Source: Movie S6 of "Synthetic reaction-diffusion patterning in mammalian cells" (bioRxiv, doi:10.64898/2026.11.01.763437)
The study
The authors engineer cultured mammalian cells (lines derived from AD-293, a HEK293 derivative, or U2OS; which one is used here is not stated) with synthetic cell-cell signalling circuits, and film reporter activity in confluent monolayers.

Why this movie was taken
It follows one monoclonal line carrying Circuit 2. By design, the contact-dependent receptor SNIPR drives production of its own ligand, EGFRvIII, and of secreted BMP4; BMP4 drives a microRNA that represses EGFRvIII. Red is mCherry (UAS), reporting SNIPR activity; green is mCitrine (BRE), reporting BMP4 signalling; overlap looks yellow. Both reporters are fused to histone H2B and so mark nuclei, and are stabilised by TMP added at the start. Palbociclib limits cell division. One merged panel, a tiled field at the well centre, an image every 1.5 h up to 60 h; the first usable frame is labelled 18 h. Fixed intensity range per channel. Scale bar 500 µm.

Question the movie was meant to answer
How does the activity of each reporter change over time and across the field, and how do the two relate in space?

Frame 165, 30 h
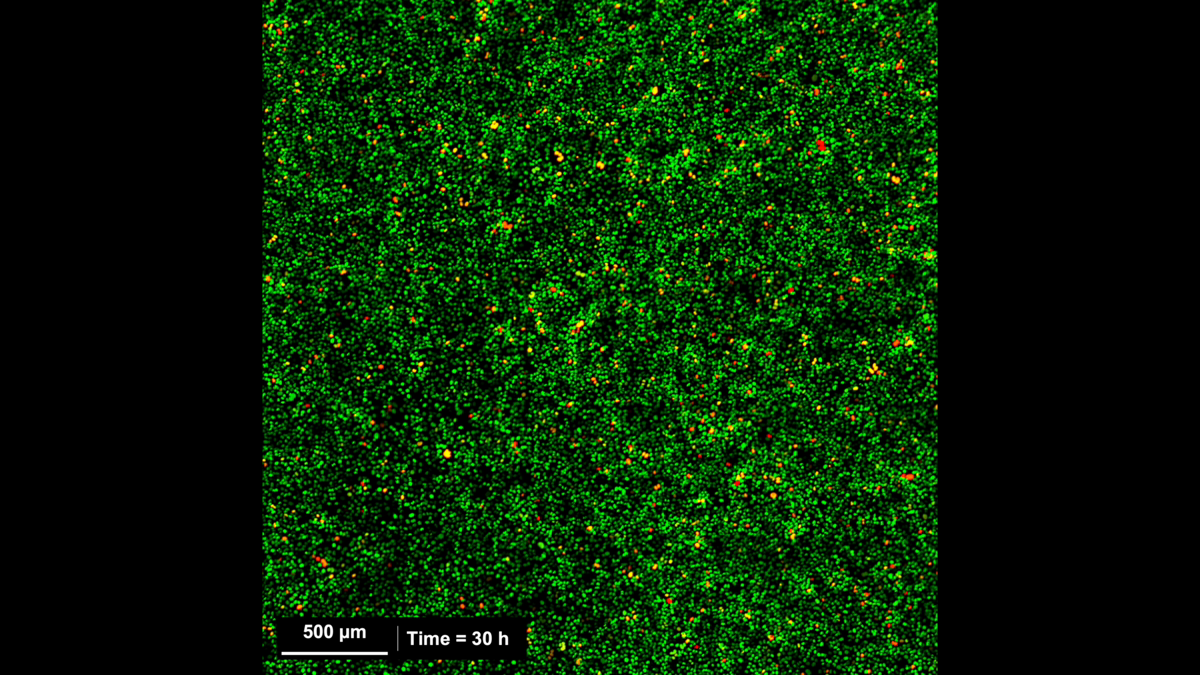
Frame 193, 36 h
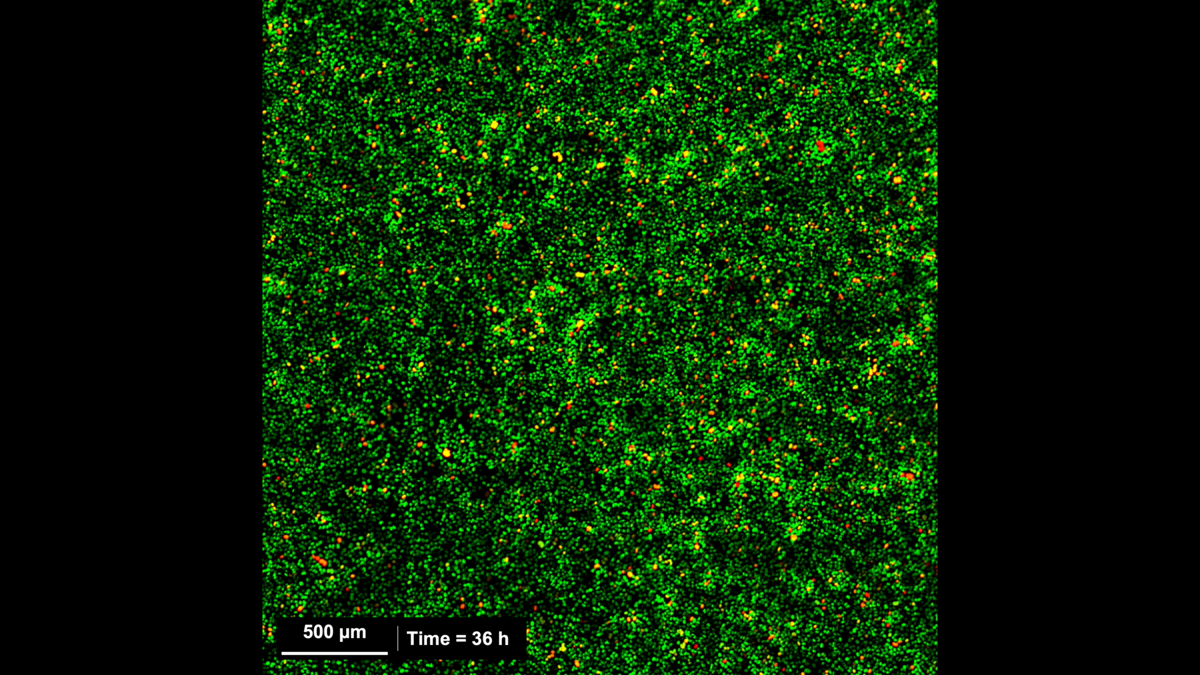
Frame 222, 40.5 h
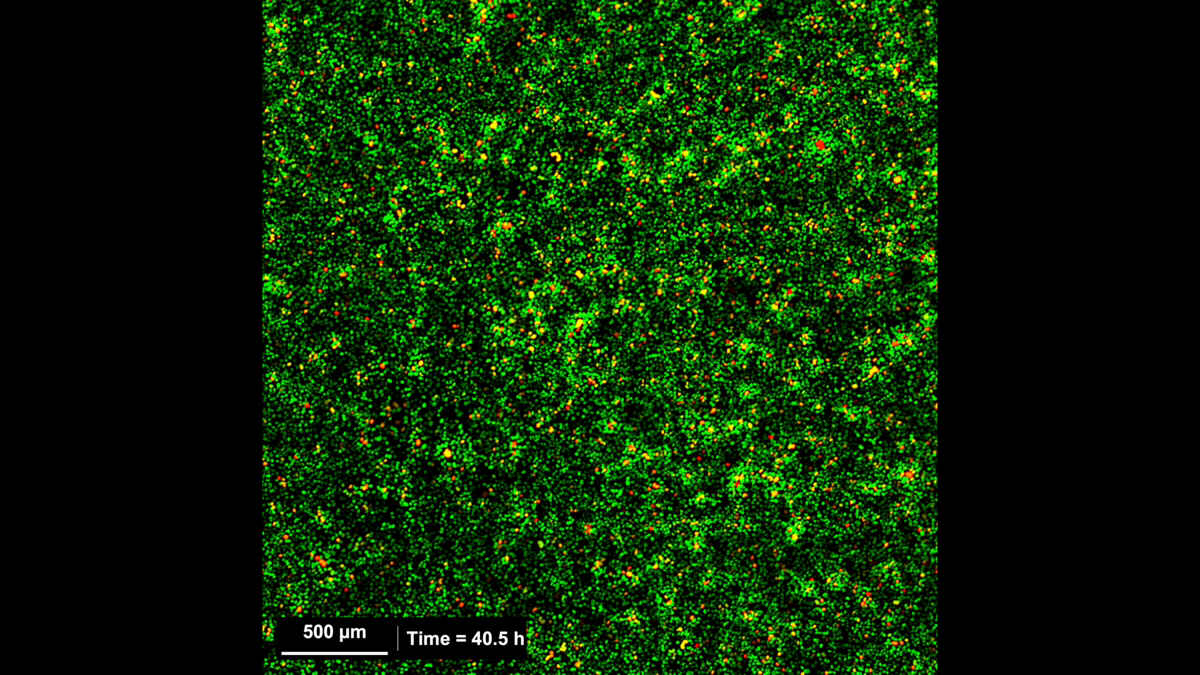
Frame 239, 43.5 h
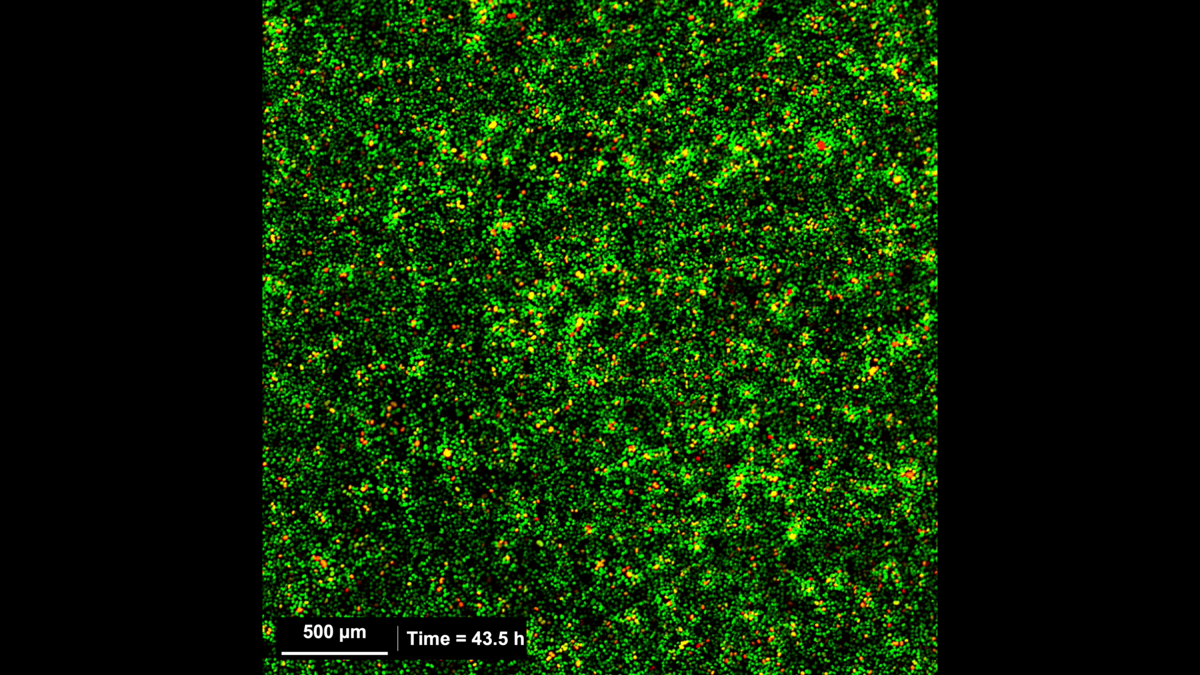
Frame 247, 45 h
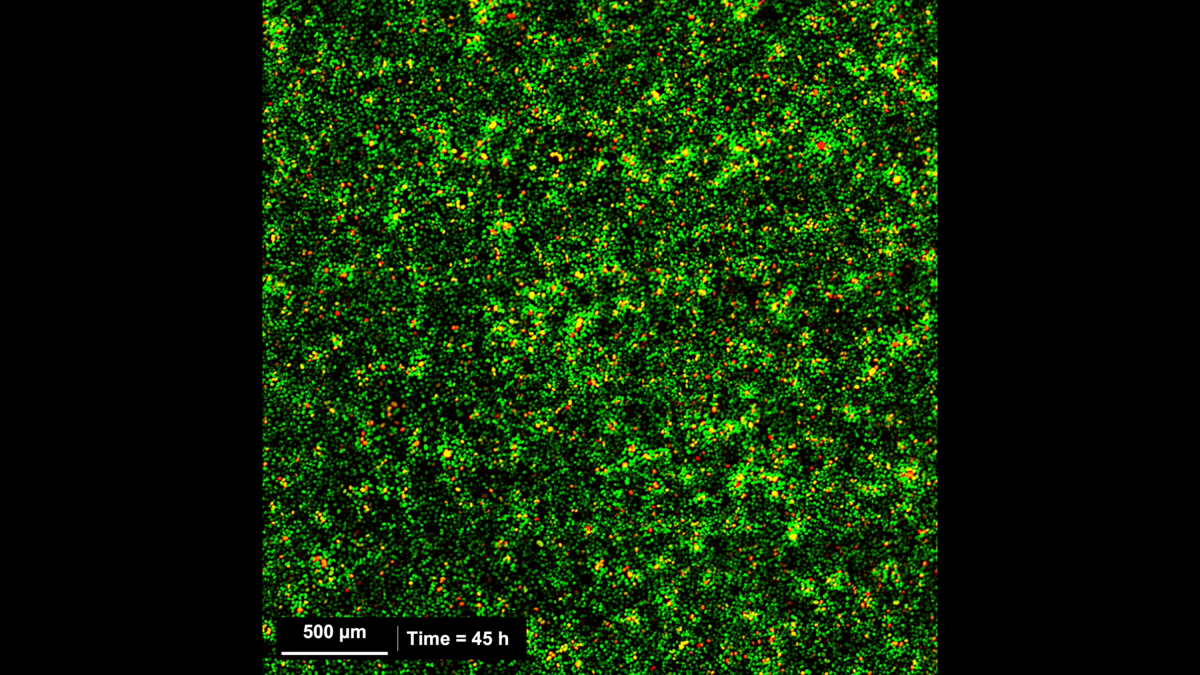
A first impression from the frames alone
The BMP response turns from uniform to polarised: patches deepen while the tissue between them stops rising and slips back. Until about 30 h mCitrine rises nearly everywhere. From about 36 h it rises in fixed patches, while tracked notes show the dimmest quarter ending near its 18 h level. A stabilised H2B reporter in barely dividing cells should not fall unless new production has almost stopped. Added local sources alone would leave the background level or rising, so the shared early BMP input must have shrunk. Possible causes are used-up serum or leaky ligand, capture of ligand by strongly responding patches, BMP-induced secreted antagonists or inhibitory SMADs, or loss of TMP protection. Background loss with peak growth is also what activator-inhibitor sharpening would look like, so the cause matters. The final slight rise in dim tissue (57 to 58.5 h) needs explaining too.

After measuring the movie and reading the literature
Background BMP reporter fades as patches keep brightening
In one film of engineered cells, the BMP reporter first brightens everywhere; after about 33 h it keeps brightening near the signalling spots and fades by about 12% far from them, which fits a reporter with a half-life of hours responding to a weakening shared input, although slow loss of the reporter itself has not been excluded.

The tests that would settle the cause are not available: no constitutive reporter, no circuit-free BRE line, no pSMAD staining, no refreshed medium, and one movie of this line. What follows is a confirmed but modest pattern with an inferred cause.

The first reader saw the BMP reporter change from rising everywhere to rising in patches while tissue between slipped back. Between 18 and 30 h only 1% of 1,696 blocks dim; between 30 and 54 h 27% do. Choosing dim tissue by its own dimness biases this, so I used distance from red SNIPR domains. Tissue more than 60 um away peaks near 32 h and loses about 12% by 55 h, while domains gain over half; none of 200 random shifts of the map gave a fall. Defining domains at 36 h makes the fall smaller. Of linked nuclei 60-110 um away, 52% of 624 lose more than 10%, though only 31% of nuclei could be linked. The dimmest quarter does not return to its 18 h level; it stays about a quarter above.

The interpretation needs correction. At the paper's default TMP dose the reporter half-life is 12.4 h. Levelling off is then largely approach to steady state, and production falls by about 39% in far tissue without stopping, while rising in domains. The dose is not restated for this well; a 33 h half-life would make the fall 73%.

The 25-well Circuit 2 titration, on another line, helps. The well mean fades in 10 of 10 wells at Shield1 50-100 nM and 1 of 10 at 400-800 nM. That goes against patches capturing ligand or sending out inhibitors as the main cause, although domain BMP4 could mask such an effect at high Shield1. Fade timing varies with DMH1, which one shared reporter loss would not give, but only three wells are clear of the floor.

Against a BMP-specific reading, Activin-driven mCitrine fades in 5 of 5 A83-01-free Circuit 1 wells, so TMP loss or ageing medium keeps 0.28. Far tissue in Movie S1 rises after 30 h. Ligand consumption is favoured by analogy with low-dose BMP4 in stem cells and BMPs in serum; it is inferred.

The final rise is near nil far from domains here and may include red haze. In the titration it appears in 8 of 8 wells at high Shield1 with DMH1, consistent with accumulating BMP4, which the authors discuss generally.

The paper plots normalised contrast and does not mention the decline. The result is real, small and probably ordinary.

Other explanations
1. TMP loss, bleaching or ageing medium, 0.28. For: Activin-driven mCitrine fades in 5 of 5 A83-01-free wells of S5 and in the dim quarter of 10 of 25; lower TMP shortens half-life. Against: domains in the same field rise; S1 far tissue rises after 30 h; fade timing varies with DMH1. A moderate uniform loss beneath local production is not excluded.
2. Adaptation in every cell (SMAD6/7, receptor loss, antagonists), 0.20, inside the fading-drive class. For: independent of Shield1-driven domains. Against: earlier peak at high DMH1, where signalling is weaker.
3. Patches capture BMP or emit antagonists / activator-inhibitor sharpening, 0.06 as main cause. For: contrast rises as background falls, and fading in S6 is deepest far from red. Against: in S7 fading is commonest at low Shield1. Caveat: at high Shield1, domain BMP4 could mask a capture effect, and S7 is another line.
4. Display or codec, 0.03 for the fall. Red haze rises from 7 to 38 in dim tissue and far dG/dR 54-60 h correlate 0.45; it would raise green, so it may explain the small late rise in S6, not the fall.
5. Dilution or cells leaving, 0.03. Detected nuclei fall 12,239 to 11,659 from 30 to 60 h, about 5%; far density -4%. This could account for some of the 12%, but linked nuclei themselves dim.

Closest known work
Nearest: PMC6398983 (opened at keyword passages): SMAD4 response to low BMP4 declines on a dose-dependent time scale, read as ligand depletion. Same: BMP response fades in unrefreshed culture. Differs: hESCs, added ligand, no synthetic circuit. What is left as new is only the description that this occurs beneath growing domains in a synthetic patterning culture.
PMC2663541 (opened): fetal calf serum contains BMP4, 6 and 9 that drive a BRE reporter. A possible source; no time course of loss.
PMC6303393 (opened): Nodal-Lefty pattern in HEK293, domains by 36 h then constant; activator-only signal declines from 50-60 h, attributed to medium/luciferin. Same: late fall possibly from medium; differs: no uniform phase fading beneath growing domains.
PMC13232235 (opened at keyword passages): juxtacrine activation with paracrine inhibition; nearest architecture; no such decline in passages read.

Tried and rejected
Dim quarter chosen at 30, 51 or 60 h: sign depends on choice, so replaced by red-distance classes with a shift null. Gap/nucleus pixels chosen at 54 h and the low-red-change subset are dominated by selection and cell movement (gap pixels 35 to 1 to 15) and were discarded; the low-red-change subset's own fall in late green (57.2 to 42.7, 54-60 h) goes against a simple late rise there but has the same selection problem. S2 green too dim. Intensity scaling of S5 and S7 is not stated, so only within-well trends are used. Shield1/DMH1 doses of Movie S6 were not found. S1: 21% of blocks fall 18-30 h and tissue beyond 150 um dips 7.8 to 7.1 at 24 h before rising, so 'S1 does not fade' holds only from 30 h. S7 wells at Shield1 200 are mixed (mean -10, +7, +21, +40, +34%).

